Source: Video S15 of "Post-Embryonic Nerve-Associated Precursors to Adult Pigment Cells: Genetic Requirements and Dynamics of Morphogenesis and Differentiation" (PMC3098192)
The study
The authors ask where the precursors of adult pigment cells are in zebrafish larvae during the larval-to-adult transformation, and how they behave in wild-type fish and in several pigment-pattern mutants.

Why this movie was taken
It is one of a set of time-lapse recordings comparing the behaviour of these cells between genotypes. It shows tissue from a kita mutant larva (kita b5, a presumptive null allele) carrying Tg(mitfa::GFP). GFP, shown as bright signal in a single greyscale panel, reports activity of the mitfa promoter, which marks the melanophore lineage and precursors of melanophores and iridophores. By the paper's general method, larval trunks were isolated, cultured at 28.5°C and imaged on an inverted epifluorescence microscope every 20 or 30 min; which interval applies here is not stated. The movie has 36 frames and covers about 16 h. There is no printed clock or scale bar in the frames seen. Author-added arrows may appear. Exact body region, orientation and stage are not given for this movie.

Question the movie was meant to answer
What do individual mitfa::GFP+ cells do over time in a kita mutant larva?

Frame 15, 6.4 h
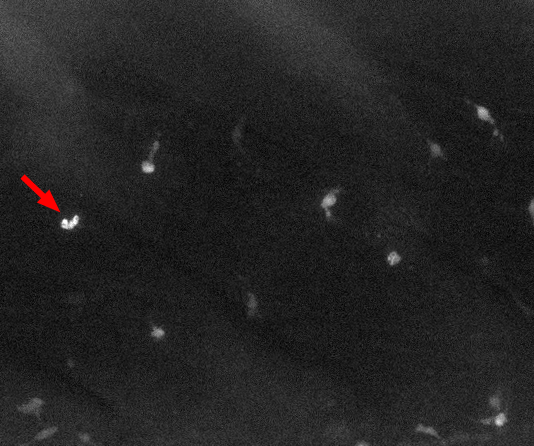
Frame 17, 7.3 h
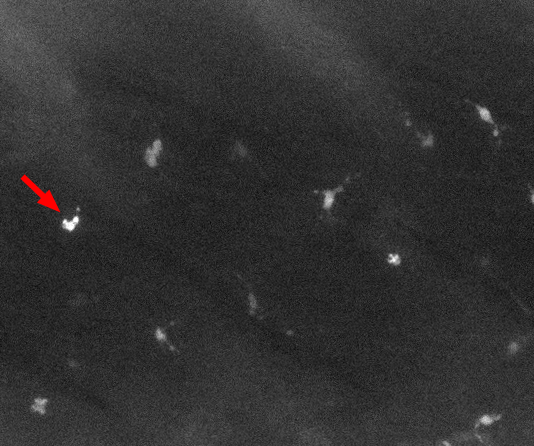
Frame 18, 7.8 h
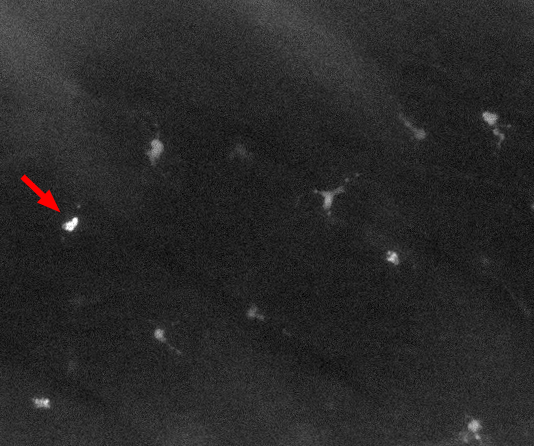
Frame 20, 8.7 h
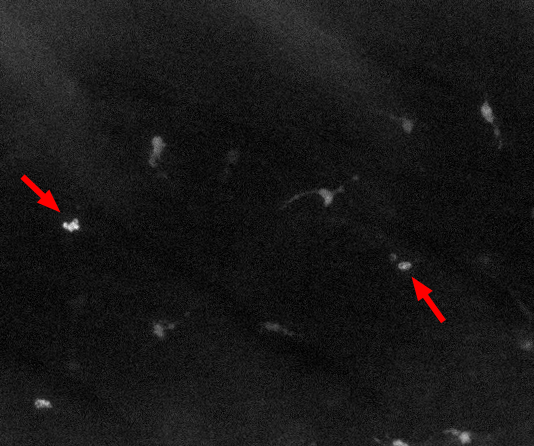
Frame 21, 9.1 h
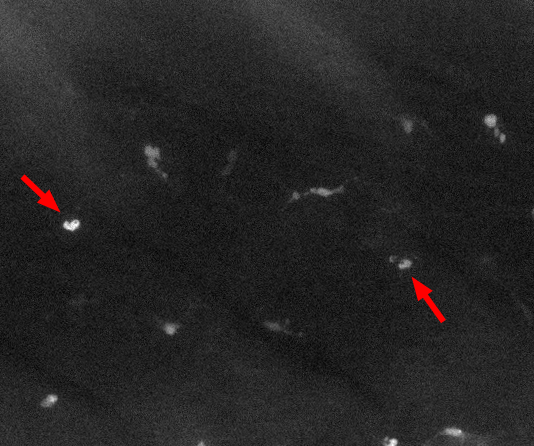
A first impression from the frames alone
Corpses keep their GFP for a similar time and then vanish within one interval. Seen: three cells collapse near frames 13, 14 and 17. Their main bodies last roughly four to five hours and disappear between frames 23 and 24 (two cells) and frames 28 and 29 (one). Brightness stays high until the last frame instead of decaying. Established: macrophages often clear apoptotic cells soon after collapse, and GFP can be lost by membrane rupture or by acidification and degradation in a phagosome. Inference: an internal clock to secondary necrosis, or a rate-limiting wait for a phagocyte, could set the delay. Explant culture may lengthen the wait because there is no circulation to supply phagocytes.

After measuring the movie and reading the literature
Dead pigment-cell precursors linger, then vanish between frames
In cultured skin of one zebrafish mutant, three dying pigment-cell precursors collapsed into bright, almost still bodies that lasted about five hours and then disappeared between two images, but three cases cannot show a fixed timer and the cause of the disappearance was not tested.

Pigment-cell precursors lacking Kit signalling often die, and this movie shows what becomes of some of the bodies. The cause of their disappearance is untested: nothing here labels phagocytes, membrane integrity or pH.

Three cells collapse in view and then sit almost still as bright, lumpy remnants: the second arrowed cell from frame 13, the third from frame 14 and an unarrowed one at lower left from frame 17. In 3 of 3 the delay is 10-12 frames, 4.6-5.5 h on the labelled clock, or 3.3-6 h given the stated 20 or 30 min steps. A fourth is already compact when filming starts and lasts at least nine frames. In 4 of 4 the main body goes from clear signal to background between two frames. The observation is confirmed, with limits. Two bodies hold steady; the other two lose about a quarter to a third of their signal first, and one of three living controls drifts as much. The third cell's small satellite outlives its main body.

Two corpses vanish together at 23-24. There is no drift, the background changes no more than elsewhere, and living cells and the lower-left corpse remain sharp. Against this, two edge cells are lost then and image noise falls, so an acquisition change cannot be fully excluded. The other two losses fall in different intervals.

A common clock is not established. Three delays from one explant, chosen by eye in a short movie, do not define a distribution, and several measurements go against it. A ring-like fragment moves off and is gone within two frames. In Figure 7E the body has broken up by 160 min, with debris still visible at 200 min. One erbb3b corpse in Video S13 lasted about 15 frames but dimmed before it went. Four other movies, S5, S6, S14 and S16, gave no death that could be scored in the frames viewed and so test nothing.

The likeliest account is ordinary cell death followed by engulfment with loss of GFP, or by rupture. Moving fragments slightly favour phagocytes. The nearest paper opened finds that zebrafish microglia engulf ablated neurons in about 27 min; fly macrophages acidify corpses in about 25 min. Either could fit in one interval here, so the hours of waiting would come earlier. That is inference.

The source paper reports the fragmentation and loss of the three arrowed cells and frequent death in kita mutants. In the passages and figures read, it does not measure how long corpses last. What is left as new is a persistence time for three corpses, a small addition to a known process.

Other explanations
Cause of the final loss (with the two above, about 100%):
1. Secondary necrosis/rupture, about 25%. For: near-flat then lost in place (D, and B apart from slow decline). Against: no released-GFP halo seen, though it could be too brief.
2. Extrusion or washing off the surface, about 15%. For: whole body lost at once. Against: no displacement or defocus first; depth not recorded, not testable here.
3. Focus/acquisition change, about 10%, and only for B and C. For: joint loss with two edge cells at 23-24 and lower noise. Against: living cells and D stay sharp; A and D vanish at other intervals. Bleaching or display scaling, under 2%: living controls do not step down at 23-24.
Cause of the delay, a separate question:
4. Intrinsic timer, about 7%. For: 10, 11, 12 frames in 3 of 3. Against: n=3 from one explant, selected by eye, long delays cut off by the movie's end; uncertain frame step; B's fragment gone within two frames; Fig 7E's body no longer compact by 160 min after the row starts, so compact persistence is seen in 4 of 5 deaths followed to an end (B, C, D, S13 against Fig 7E).
5. Waiting for a phagocyte, possible and not tested.

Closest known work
Nearest opened: PMC4553390, zebrafish spinal microglia engulf laser-ablated neurons in about 27 min on average, with fluorescence later lost. Same: live clearance in zebrafish. Differs: induced death, neurons, intact larvae, labelled phagocytes.
PMC7612538 (opened), fly embryo macrophages: uptake about 5-7 min, maximal acidification about 25 min, GFP quenching. Same: a route to GFP loss. Differs: organism, labelled phagocytes, gradual quenching.
PMC3098192 (source): same cells, losses described without a delay.
Search results only, not opened: PMC9674339, PMC13522565, PMC3664566, PMC12516128.
Left as new: only the 10-12 frame persistence of three corpses in this explant. Four searches gave no such measurement for these cells; that search is limited.

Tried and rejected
Splice or drift at 23-24: not found, but a small acquisition change is not excluded. Bleaching as cause of the abrupt loss: rejected. Blob search: recovered A-D in main but, in S5, mixed corpses with living or autofluorescent spots, so not used as a negative; other stable spots it listed in main were not checked one by one, so further deaths may be missed. A bright round cell at lower right near frames 13-14 extends processes again by 16, so not counted. Haze near C's site in frames 22-32 could be a phagocyte, released GFP or a deep cell: unresolved.

